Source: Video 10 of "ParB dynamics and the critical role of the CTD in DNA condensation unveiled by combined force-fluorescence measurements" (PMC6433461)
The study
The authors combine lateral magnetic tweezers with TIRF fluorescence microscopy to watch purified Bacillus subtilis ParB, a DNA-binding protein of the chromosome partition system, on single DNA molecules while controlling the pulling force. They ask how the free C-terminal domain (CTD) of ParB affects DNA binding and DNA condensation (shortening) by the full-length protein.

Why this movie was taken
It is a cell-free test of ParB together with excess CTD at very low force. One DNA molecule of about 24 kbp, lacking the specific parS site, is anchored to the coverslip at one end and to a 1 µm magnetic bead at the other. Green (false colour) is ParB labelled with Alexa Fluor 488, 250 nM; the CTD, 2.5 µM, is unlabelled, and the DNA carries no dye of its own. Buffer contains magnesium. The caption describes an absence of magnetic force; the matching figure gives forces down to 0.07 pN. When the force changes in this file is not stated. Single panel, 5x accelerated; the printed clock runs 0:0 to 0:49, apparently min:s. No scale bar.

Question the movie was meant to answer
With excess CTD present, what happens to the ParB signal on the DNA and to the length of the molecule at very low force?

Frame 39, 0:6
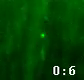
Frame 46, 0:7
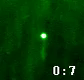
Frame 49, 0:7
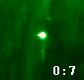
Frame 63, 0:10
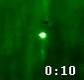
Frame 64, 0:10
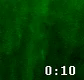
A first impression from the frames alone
The bright focus starts well away from the presumed bead body, then the two converge, so it may not be simple rim scatter. Seen: around 0:6 to 0:11 the saturating focus is separated from the dark body by more than twice the body's own width, about a third of the largest tether length seen later. By 0:12 the gap is small, and at 0:14 the two move together. Inference: if the dark body is the 1 µm bead, light from its rim cannot sit that far out unless the bead is high and throws a displaced scattered beam. The converging gap would then report the bead descending as tension falls. A competing reading with more biological interest is that the early focus is a ParB cluster on the DNA between anchor and bead. The sudden on-off changes and saturation make that less likely but do not exclude it. Either way, early length estimates based on the focus are too short.

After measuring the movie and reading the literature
Bright spot stays put while dark patch approaches
In one movie of one stretched DNA molecule, the brightest spot stays in place for about five seconds while a small dark patch farther out, possibly the pulling bead, moves in toward it, so the bright spot may not mark the end of the molecule at that time.

The movie shows one DNA molecule pulled by a magnetic bead while labelled ParB coats it, with excess unlabelled CTD. The tests that would settle this finding cannot be run on these files: there is no bright-field bead track, bead height, force record or bare-DNA control. What follows is one molecule.

The first reader saw that the bright focus sits far from a dark body on the same line and that the gap then closes. The pixels support this. In frames 47-63 the focus is at y 35.0 and the patch at y 20-22, a gap of 13-15 px in the 7 of 17 frames where the patch is detected, against a patch width of about 3.5 px and a maximum extension of about 44 px. In frames 72-77 the gap is 6-9 px. The closure is one-sided: over 17 frames of 43-74 the patch moves in about 7 px and the focus does not (slope -0.03). Joint movement at 0:14 is weak, and before frame 39 the patch is not detected.

Bead height is a serious explanation, because in the group's 2018 paper beads lift off at about the forces used here and vanish from the evanescent field. Two measurements point away from it. The focus is most saturated when the gap is widest, though this is confounded with time and frame 89 is bright again near the anchor. The offset patch is found in 2 of 23 later frames against 15 of 32 early ones, though a faint patch would be missed.

A clump riding freely on the DNA also fails: in Video 8, without CTD, a dot follows its bead with slope 0.61, while this focus stays still. My leading reading is a ParB-DNA clump or particle briefly held at the glass, with the dark patch as the bead. Against it, the focus blinks off within a frame, lies 2-5 px farther out in frames 12-34, shifts outward in 75-77, and its low jitter may come from saturation. I put it at 0.40 and bead optics at 0.30.

The paper does not report this. It discusses a bright dot only at the anchor, as DNA sticking to the surface, and Figure 5C shows no dark body or displaced focus. Surface sticking elsewhere would be a small extension of that explanation. Practically, if the dark patch is the bead, the focus gives only about 0.6 of its distance from the anchor in frames 43-63, so early length readings from the focus would be too short. Nothing here tests the paper's conclusions, which rest on many molecules.

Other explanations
1. Bead light displaced by bead height (the first reader's preferred reading), 0.30.
For: in the same group's setup the 1 µm bead lifts off at about 0.6-0.8 pN (opened) and goes dark when it leaves the evanescent field; a bright column beyond the bead accompanies the bright focus.
Against: the focus is more saturated when the gap is large (Spearman +0.52, p 0.016, n 21; median saturated area 17 px at gap >=12, 0 at gap <9). This test is confounded with time, covers only frames 43-86, and frame 89 is again strongly saturated (18 px) when the focus is near the anchor, so it is weak. In the 2018 paper a descending bead first moves outward; here only inward motion is measured, but the patch was not measurable before frame 43, so an earlier outward phase is not excluded. On later passes (focus y 28-48) an offset patch is found in 2 of 23 frames against 15 of 32 early; injected patches of depth 20/30/40 are recovered in 8/23, 17/23 and 22/23, so a weak one would be missed, and force and height may differ between passes.
2. The focus is the bead and the dark patch its shadow or an interference fringe, 0.14. The later-pass count is weak evidence against; a height change at fixed position would rescue it.
3. Unrelated fluorescent particle on the glass along the tether line, 0.12. Off-tether spots occur in videos 8, 2 and 11. Alignment with the DNA makes it less likely.
4. Compression or background-subtraction artefact, 0.04. The patch travels steadily over about 40 frames and is in frame 46.

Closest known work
Nearest: PMC5831119 (opened, passages only; same group and setup). Same: ParB-coated tethers in lateral tweezers with TIRF, bead lift-off, DNA near the bead invisible, bead leaving the evanescent field and losing fluorescence. Differs: in the passages read, no dark body and no bright focus displaced from the bead.
PMC6433461 (source, opened). Same: surface sticking of DNA at low force with a bright dot. Differs: at the anchor only; the mid-tether dot in Video 8 is not mentioned in the passages read.
PMC10681803 (opened, passages): ParB-DNA clusters on stretched DNA, but with parS, and with CTP; no bead in the imaging passages read and no CTD.
PMC5731820 (search result only, not opened): free CTD decondenses ParB-DNA.
Left as new: only that, in one molecule, the bright focus and a dark bead-like patch are separate for several seconds.

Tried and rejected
A cluster at a fixed site on freely stretching DNA: focus does not follow the patch (slope -0.03, 17 frames), while a similar position fit in video 8 gives 0.61. One fixed optical offset behind every focus: not supported, 2 of 23 later frames against 15 of 32, with limited sensitivity to faint patches. Brightness against gap as a test of bead descent: points against it but is confounded with time and frame 89 is bright again. Jitter as proof of sticking: not decisive; video 2's bead jitter also falls to 0.05-0.1 px mid-movie and saturation lowers jitter. Duplicate frames: none. My bead centroid failed in the middle of video 9, so nothing rests on it. Matching Figure 5C to frames failed.

